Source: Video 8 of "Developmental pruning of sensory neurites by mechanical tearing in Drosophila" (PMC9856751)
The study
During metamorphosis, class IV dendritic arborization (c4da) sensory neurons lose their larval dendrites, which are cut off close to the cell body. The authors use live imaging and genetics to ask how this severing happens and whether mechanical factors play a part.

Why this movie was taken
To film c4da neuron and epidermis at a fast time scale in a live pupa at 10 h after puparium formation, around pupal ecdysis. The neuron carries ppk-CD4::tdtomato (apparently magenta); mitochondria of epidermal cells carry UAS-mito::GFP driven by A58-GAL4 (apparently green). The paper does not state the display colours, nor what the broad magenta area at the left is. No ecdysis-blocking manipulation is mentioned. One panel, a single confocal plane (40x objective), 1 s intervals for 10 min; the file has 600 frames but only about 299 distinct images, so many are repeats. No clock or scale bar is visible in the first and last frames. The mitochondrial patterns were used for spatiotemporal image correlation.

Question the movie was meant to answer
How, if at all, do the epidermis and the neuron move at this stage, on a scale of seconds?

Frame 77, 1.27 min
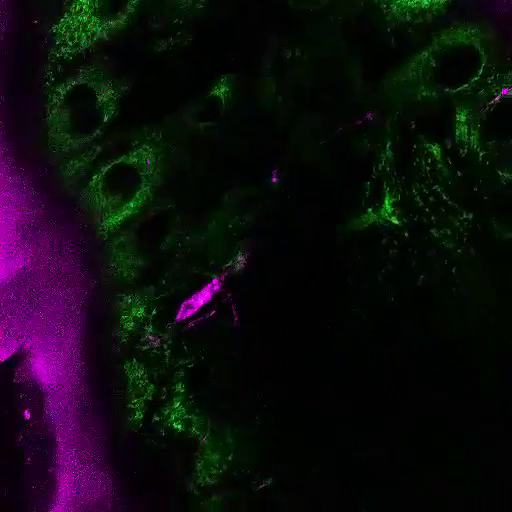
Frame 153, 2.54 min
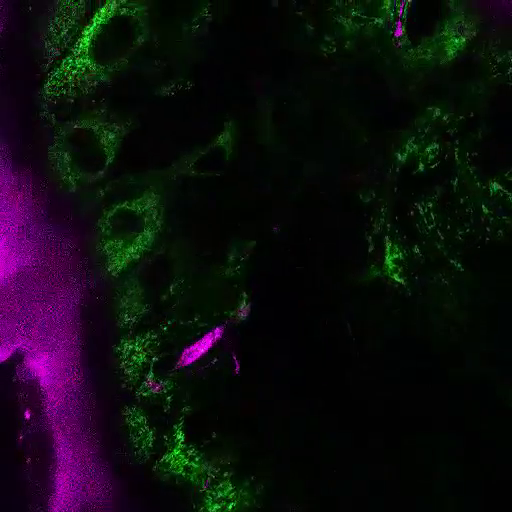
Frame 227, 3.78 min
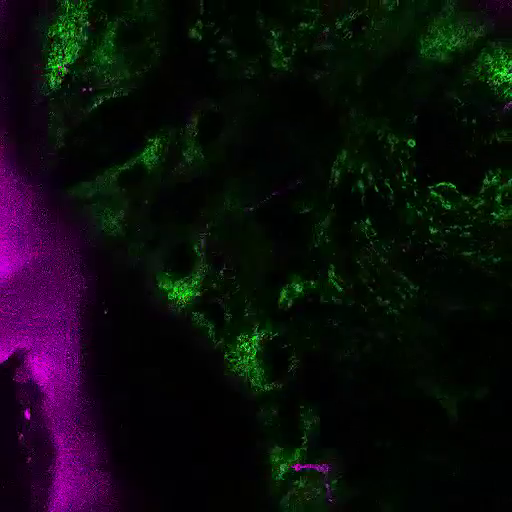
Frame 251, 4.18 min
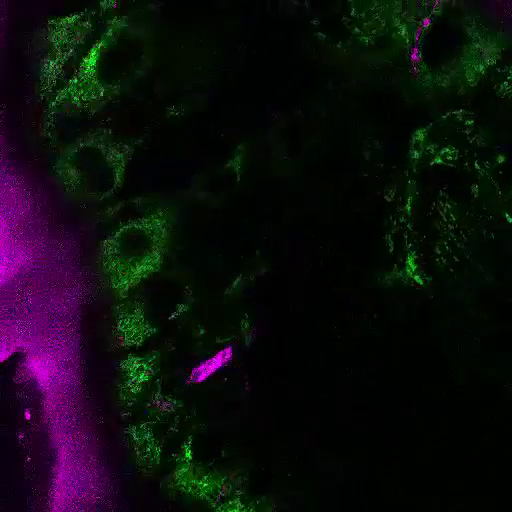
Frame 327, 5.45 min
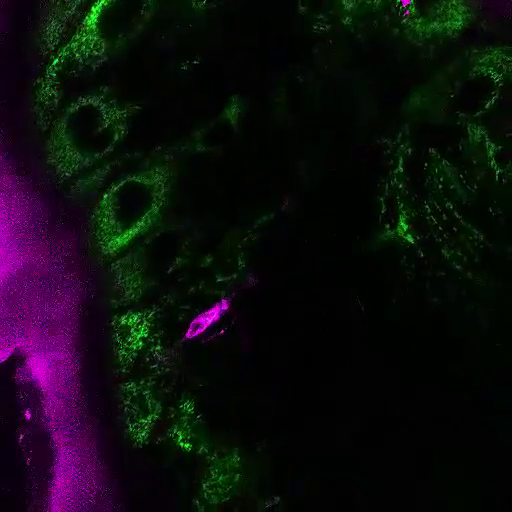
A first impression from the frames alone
Pulls and presses may follow a beat of about one minute with some beats missed, rather than an irregular timing. The summary called the six pulls irregular. Adding the presses toward the border, which move the same tissue without opening the gap, gives major events near 0.85, 1.66, 3.80, 4.82, 5.72, 6.77, 8.85 and 9.80 min (seen). Most gaps are about 0.8 to 1.05 min, and the two long ones, 1.66 to 3.80 and 6.77 to 8.85 min, are about twice that. A pacemaker may therefore run steadily while muscle recruitment or side varies, so that some beats pull, some press and some fail (inference). Patterned, side-alternating ecdysis contractions are known from other work (PMC8331185), but a missed-beat structure in the load on a pruning neuron would matter for how often dendrites are stressed. Ten minutes gives few cycles, and I chose which events to count.

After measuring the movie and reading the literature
Pupal skin is tugged on a one-minute beat
In this one ten-minute movie of one fly pupa, the skin and sensory neuron are tugged on a roughly 60-second beat at 8 of 10 expected times, with an opposite displacement half a beat later also at 8 of 10 expected times, which most likely reflects the already known alternating body contractions of ecdysis.

What cannot be tested comes first. This is one pupa and ten cycles. No muscle, nerve or opposite side is in view, and no other supplied movie I opened is fast enough: Video 2 is sampled at the beat itself and Video 5 every 5 min. Cause is therefore inference.

What is seen is a beat. I scored a pull or press whenever the neuron body dimmed or left its plane. This returns the reader's eight events, and they fill 8 of 10 slots of a 60.3 s grid within 4 s. Whole images, with no events picked, recur at 62, 124, 185, 241 and 302 s, and none of 1500 shuffles of the movement segments does as well. The beat stays when the pull windows are removed. The border is still and successive frames differ, so drift and repeats do not explain it.

The reader missed a second series. Half a cycle after the pulls, the neuron is displaced to the other side of its rest position. This too fills 8 of 10 slots, at about 60.7 s, phase 0.42 to 0.53. Alternating bouts would give that. Left-right alternation is established for pupal ecdysis, and intact pupae have published cycles of 46 to 76 s, 59 s in pre-ecdysis. One study counts faster contractions, about 3.5 per min, against about 2 here.

The missed-beat idea is partly supported. All four long intervals, two in each series, are 120 to 126 s, or two beats, and timing resumes on the grid. With only those intervals randomised the p-values are about 0.013, rising to 0.04 for a narrower random range, and the series are coupled. Against a steady clock: accumulating jitter fits almost as well (P=0.24), and prediction from the first half is 4 to 6 s off. Against silence: in 3 of 4 omitted slots the tissue still moves; only 464 s is nearly still. Graded or differently directed contractions may be the better wording than missed beats.

In the passages, figures and review file I examined, the source paper reports vigorous movement but no timing. Fig. 4 shows two instants, and Fig. S2 shows 1-min stills. The nearest paper, PMC8716061, already gives the rhythm for whole pupae. What remains is a new view of it: two opposed loads per minute at one pruning neuron, with occasional omissions. Inference: plots at 5-min steps skip about five such cycles.

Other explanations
1. No beat, irregular pulls: contradicted by two event series (8 of 10 slots each) and by recurrence (0 of 1500 shuffles). The grid was suggested by the same movie, so p-values are optimistic. About 0.03.
2. Jittery oscillator that resets or accumulates error, long intervals near 120 s by chance: not excluded; P=0.24 for accumulating jitter, and p rises to 0.036-0.046 when long intervals are drawn from 100-150 s. About 0.2.
3. Events present but weak or out of plane in the missing slots: fits 3 of 4 slots, where tissue moves; this supports graded strength and weakens the idea of true silence. Only 464 s is nearly still. About 0.35, overlapping the main reading.
4. Mixed program (bend each side plus stretch-compression), so missing pulls are a different movement: published for post-ecdysis; not excluded. About 0.2, overlapping.
5. Opposite displacement is only elastic return after a pull: against, at 192, 375 and 495 s it comes with no pull in the preceding 30-80 s or goes beyond rest; all 8 exceed rest by at least 40 px. About 0.05.
6. Drift or repeated frames: excluded.

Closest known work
Nearest: PMC8716061 (opened, passages). Same: pupal ecdysis rhythm measured in intact pupae, periods 59.4, 45.7 and 76.4 s; reports behaviour more regular than isolated CNS. Differs: whole-body midline, no epidermis or c4da neuron, no omitted beat in the passages read.
PMC8331185 (opened, passages): left-right alternating muscle calcium bouts with variable bout and rest durations. Differs: no neuron load; skipped bouts not found in passages read.
PMC4581697 (opened, passages): contraction counts per min, lowered by loss of kinin neurons. Differs: rate only.
PMC12393706 (opened by keyword, no cycle timing found). PMC9856751: source.
Left as new: the same rhythm read out as tissue displacement at one pruning neuron, with two opposed phases and an omission in each that keeps the grid, in one animal.

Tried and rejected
Integrated optical flow drifts, so it was not used as position. A velocity-peak list for the opposite movement (10 events, phase vector 0.82; 12 events, 0.64) mixed in returns from presses and was replaced by displacement beyond rest; that change was made after seeing the data. Speed and mean-velocity spectra peak at 30 s, not 60 s. The 30 s grid for all bursts is weak, p=0.02-0.08, interval CV about 0.3. Held-out prediction is off by 4-6 s in one direction. Clock versus accumulating jitter undecided. The omissions are not silent in 3 of 4 slots. Gap opening alone has several weak or uneven autocorrelation peaks (0.06 at 57 s, 0.51 at 244 s).

